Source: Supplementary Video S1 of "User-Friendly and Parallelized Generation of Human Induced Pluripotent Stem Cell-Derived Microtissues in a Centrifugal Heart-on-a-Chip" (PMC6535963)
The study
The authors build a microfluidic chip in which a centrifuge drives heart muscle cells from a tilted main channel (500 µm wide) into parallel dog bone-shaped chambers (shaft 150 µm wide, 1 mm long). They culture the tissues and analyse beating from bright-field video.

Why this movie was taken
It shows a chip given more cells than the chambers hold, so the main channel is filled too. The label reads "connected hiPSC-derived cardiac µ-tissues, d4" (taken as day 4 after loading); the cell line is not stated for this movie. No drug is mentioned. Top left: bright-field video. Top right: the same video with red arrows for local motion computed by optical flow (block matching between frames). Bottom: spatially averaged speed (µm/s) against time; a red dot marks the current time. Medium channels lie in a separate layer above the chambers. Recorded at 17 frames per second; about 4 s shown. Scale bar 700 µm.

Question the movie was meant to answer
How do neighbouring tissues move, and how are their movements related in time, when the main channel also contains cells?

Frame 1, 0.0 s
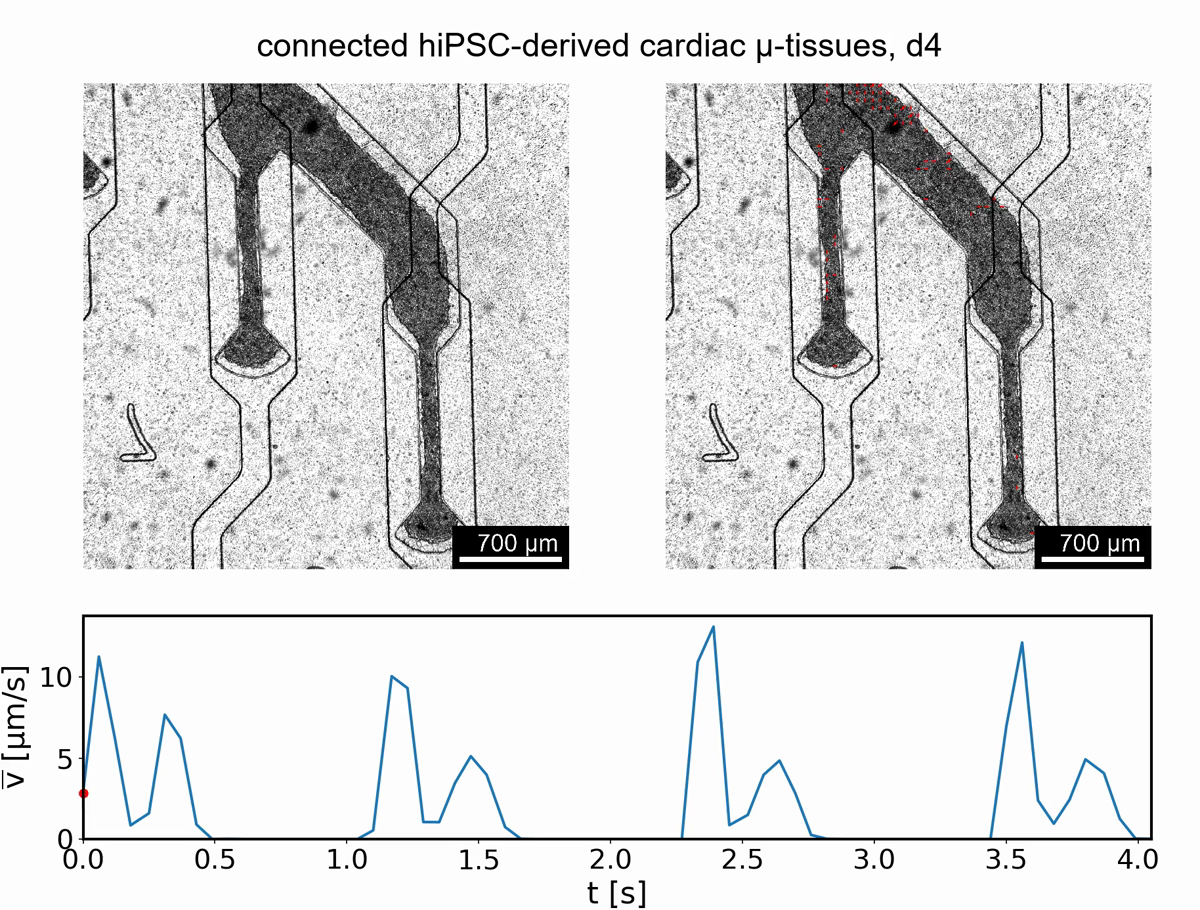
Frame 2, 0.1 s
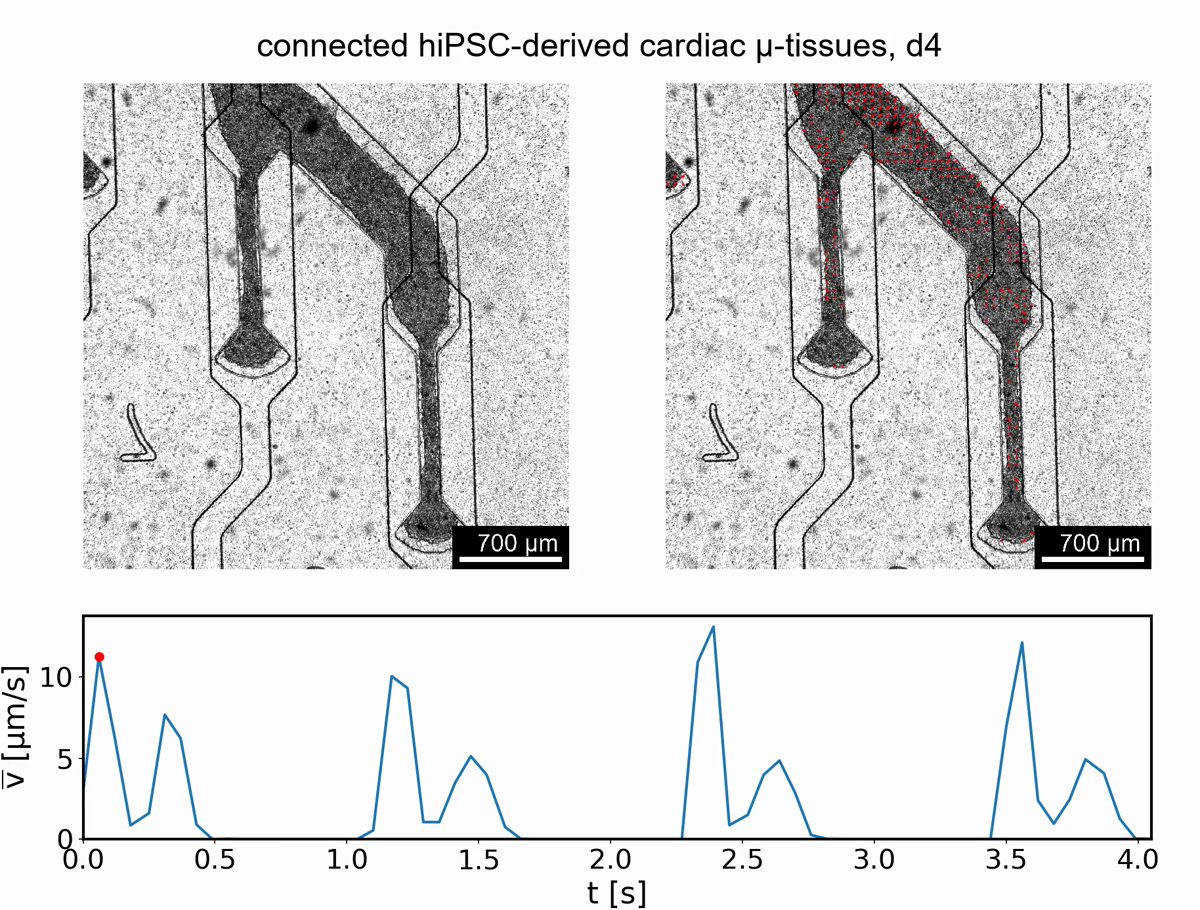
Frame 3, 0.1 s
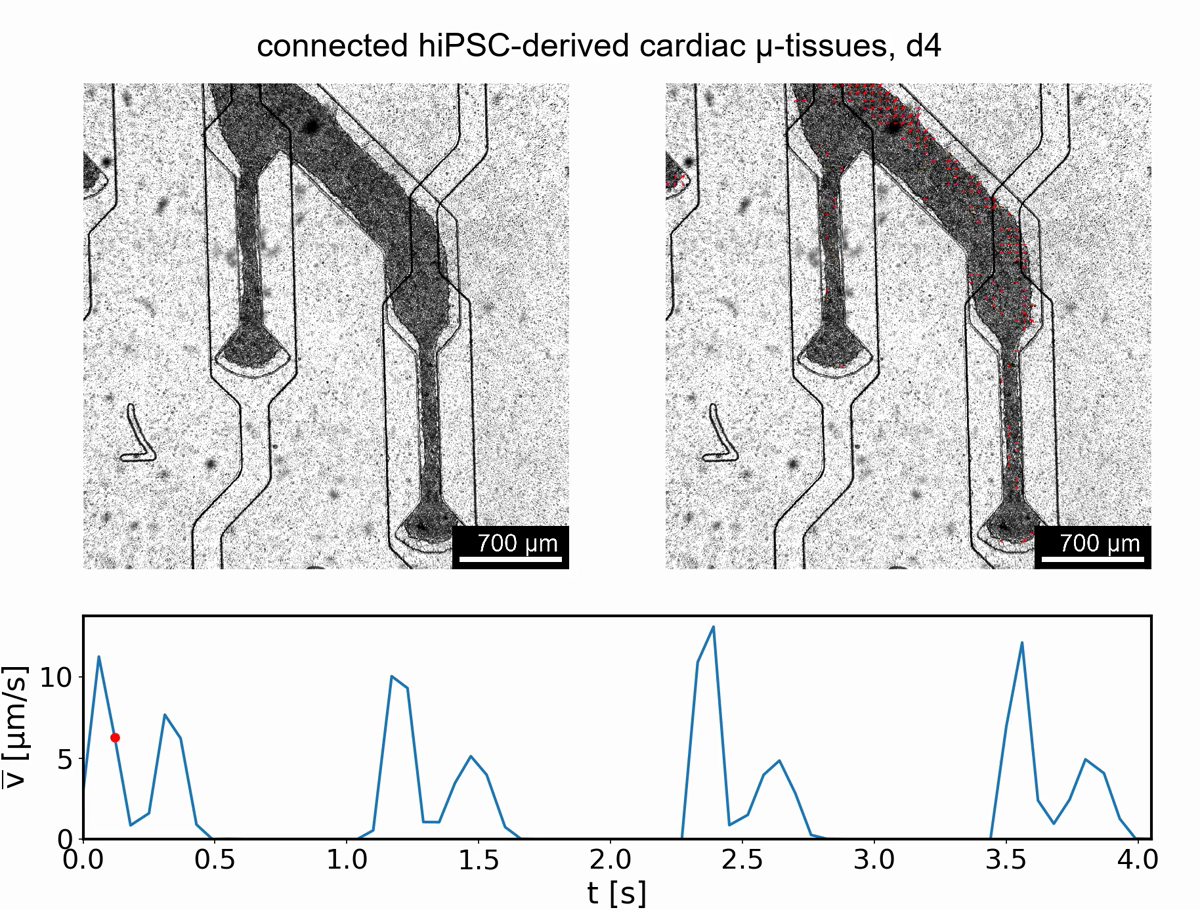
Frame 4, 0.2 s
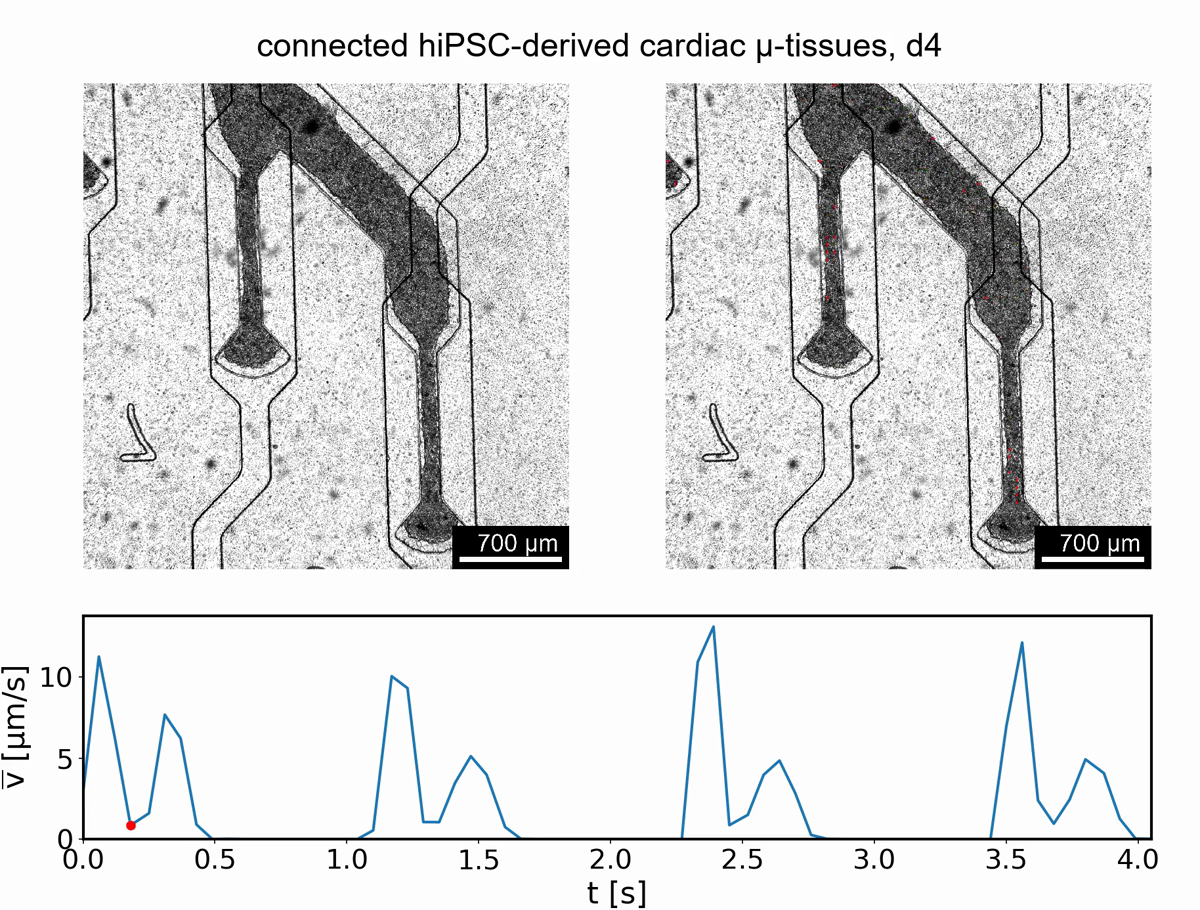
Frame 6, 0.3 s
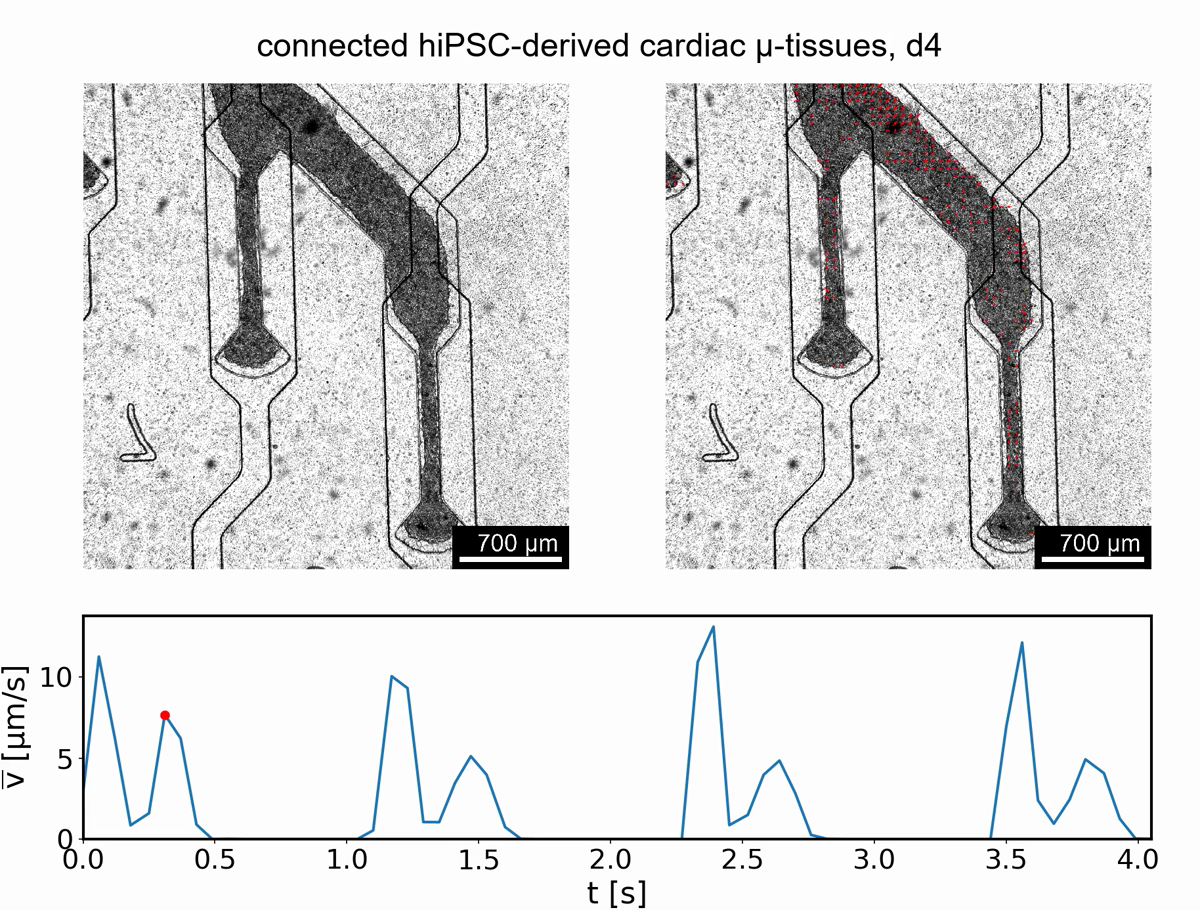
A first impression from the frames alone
The third tissue's whole contraction cycle may be shifted later by about one frame. Seen: in all four beats the knob is still moving inward when the bridge has stopped, stands still while the rest begins recoiling, and tends to keep moving as the average dies away. Where the start of a beat was sampled early (0.0, 1.1 and 3.5 s), it is absent or only partly engaged. Inference: a late start, late turn and late finish together look more like a pure delay than slower relaxation, which would delay only the end. The knob is probably the end knob of the next chamber along the tilted main channel, so excitation would have to travel along the channel and down a shaft, a path of a few millimetres. At several cm/s this could take tens of ms, so conduction is a plausible cause here, unlike for the nearer parts. Slower loading of its own fibre could also shift it. Only part of the knob is in view, and the offset equals the sampling interval.

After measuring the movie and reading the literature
Far ends of joined heart tissues beat late
In one video of heart-muscle tissues joined by cells in the feeding channel, the end of the third tissue pulled in and recoiled about 30 milliseconds late in all four beats, but so did the far end of the second tissue, which would fit a beat starting near the first tissue and spreading, although only motion was recorded.

What cannot be tested here comes first: there is no calcium or voltage signal, one connected chip, four beats and one frame per 59 ms. The cause is therefore inferred.

What is seen is firm. The third tissue shows only its end knob. Timed from the authors' motion arrows, that knob contracts and recoils after the junction in 4 of 4 beats: 31, 33, 11 and 36 ms, then 30, 34, 37 and 42 ms. It is still moving in as the bridge stops, and has no arrows while the bridge begins to recoil; its late tail is clear in 3 of 4 beats. The offset is about half a frame, not one, and two other timing methods give nearer a third of a frame on contraction. Similar-sized patches in the junction and bridge are rarely so late, and never on both phases, though single patches can be later on one.

The lag is not peculiar to the third tissue. The second tissue's far knob is late on both phases in 4 of 4 beats, while the first tissue's knob, the same shape, is not late. Asking where a spreading beat would have to start, an origin anywhere in the first tissue predicts the third knob's contraction to within about 7 ms by all three methods (predicted 16-30, measured 19-28 ms). Origins in the second or third tissue, or upstream, predict the wrong sign. Apparent speed would be roughly 9-20 cm/s, which this frame rate constrains poorly; published hiPSC-cardiomyocyte values run from 1.4 to 19-23 cm/s.

Several results cut against a simple travelling delay. Recoil ignores distance, and the lower bulb recoils before the junction in 4 of 4 beats. The smooth climb along the second fibre appears by centroid only. The knob's contraction is broader than the junction's. Isolated tissues in Video 8 have knob offsets of similar size in either direction, in a noisy measurement. Local mechanics is therefore a strong rival.

All seven figures and the supplement's text were checked. The paper says filling the channel connects neighbours as a short circuit, but neither plots nor describes this lag. The nearest known work shows contraction and relaxation waves in flat sheets, with mixed order in spontaneous beats. What remains new is the setting: joined chambers whose two visible far ends, second and third, both move late.

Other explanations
1. Local mechanics: each knob moves when its own fibre or a stronger neighbour loads it (about 30%). For: broader third-knob contraction; isolated tissues show knob offsets of either sign; recoil ignores distance. Against: the first knob, same shape, does not lag. Not separable without calcium or voltage.
2. Slow relaxation of the third tissue only (about 7%). For: recoil lag is larger than the distance line predicts. Against: contraction late in 4 of 4 beats; second knob also late.
3. Third tissue has its own pacemaker, entrained at a fixed phase (about 7%). Junction out of view; untested.
4. Measurement: integer-pixel matching and a small, cropped ROI (about 6%). A threshold would trim both ends, not shift them; lag survives thresholds and patch comparison. Against that defence: methods differ in size, 19-28 ms on contraction.

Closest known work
Nearest: PMC7511828 (passages opened). hiPSC-cardiomyocyte sheets: motion vectors with field potentials show contraction and relaxation waves from a paced site; in spontaneous beats contraction order need not follow excitation and relaxation starts centrally; 19-23 cm/s when paced. Left as new here: only the setting, chambers joined by a cell-filled channel, with both far knobs late.
PMC13628578 (passages opened, 28): hiPSC chips, 1.4 to >10 cm/s; 10-20 ms steps cannot resolve waves faster than about 10 cm/s. Our step is 59 ms, which weakens any speed quoted here.
PMC5929561 (passages opened, 30): fused microtissues conduct across within 20 ms, slower through fibroblasts.
PMC10932571 (passages opened, 24): conduction velocity in single dumbbell micro-tissues.
PMC7031392 (search abstract; opening returned no match, 29): waves in hiPSC tissue rings.

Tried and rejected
Left-panel pixel registration: rejected for timing because of codec-frozen blocks. Pure delay special to the third tissue: rejected, second knob is late in 4 of 4 beats (35). Origins in tissue two, tissue three or upstream: fail to predict the third knob (35). Threshold runs above 15 lose knob 2's recoil (31). Knob 2's Gaussian recoil width is poorly fitted (0.30±0.30; 10). Video 8 as a neighbour phase control: separate recordings, not usable. My first claim of a stepwise ladder along the second fibre was narrowed because two of three methods do not show it.

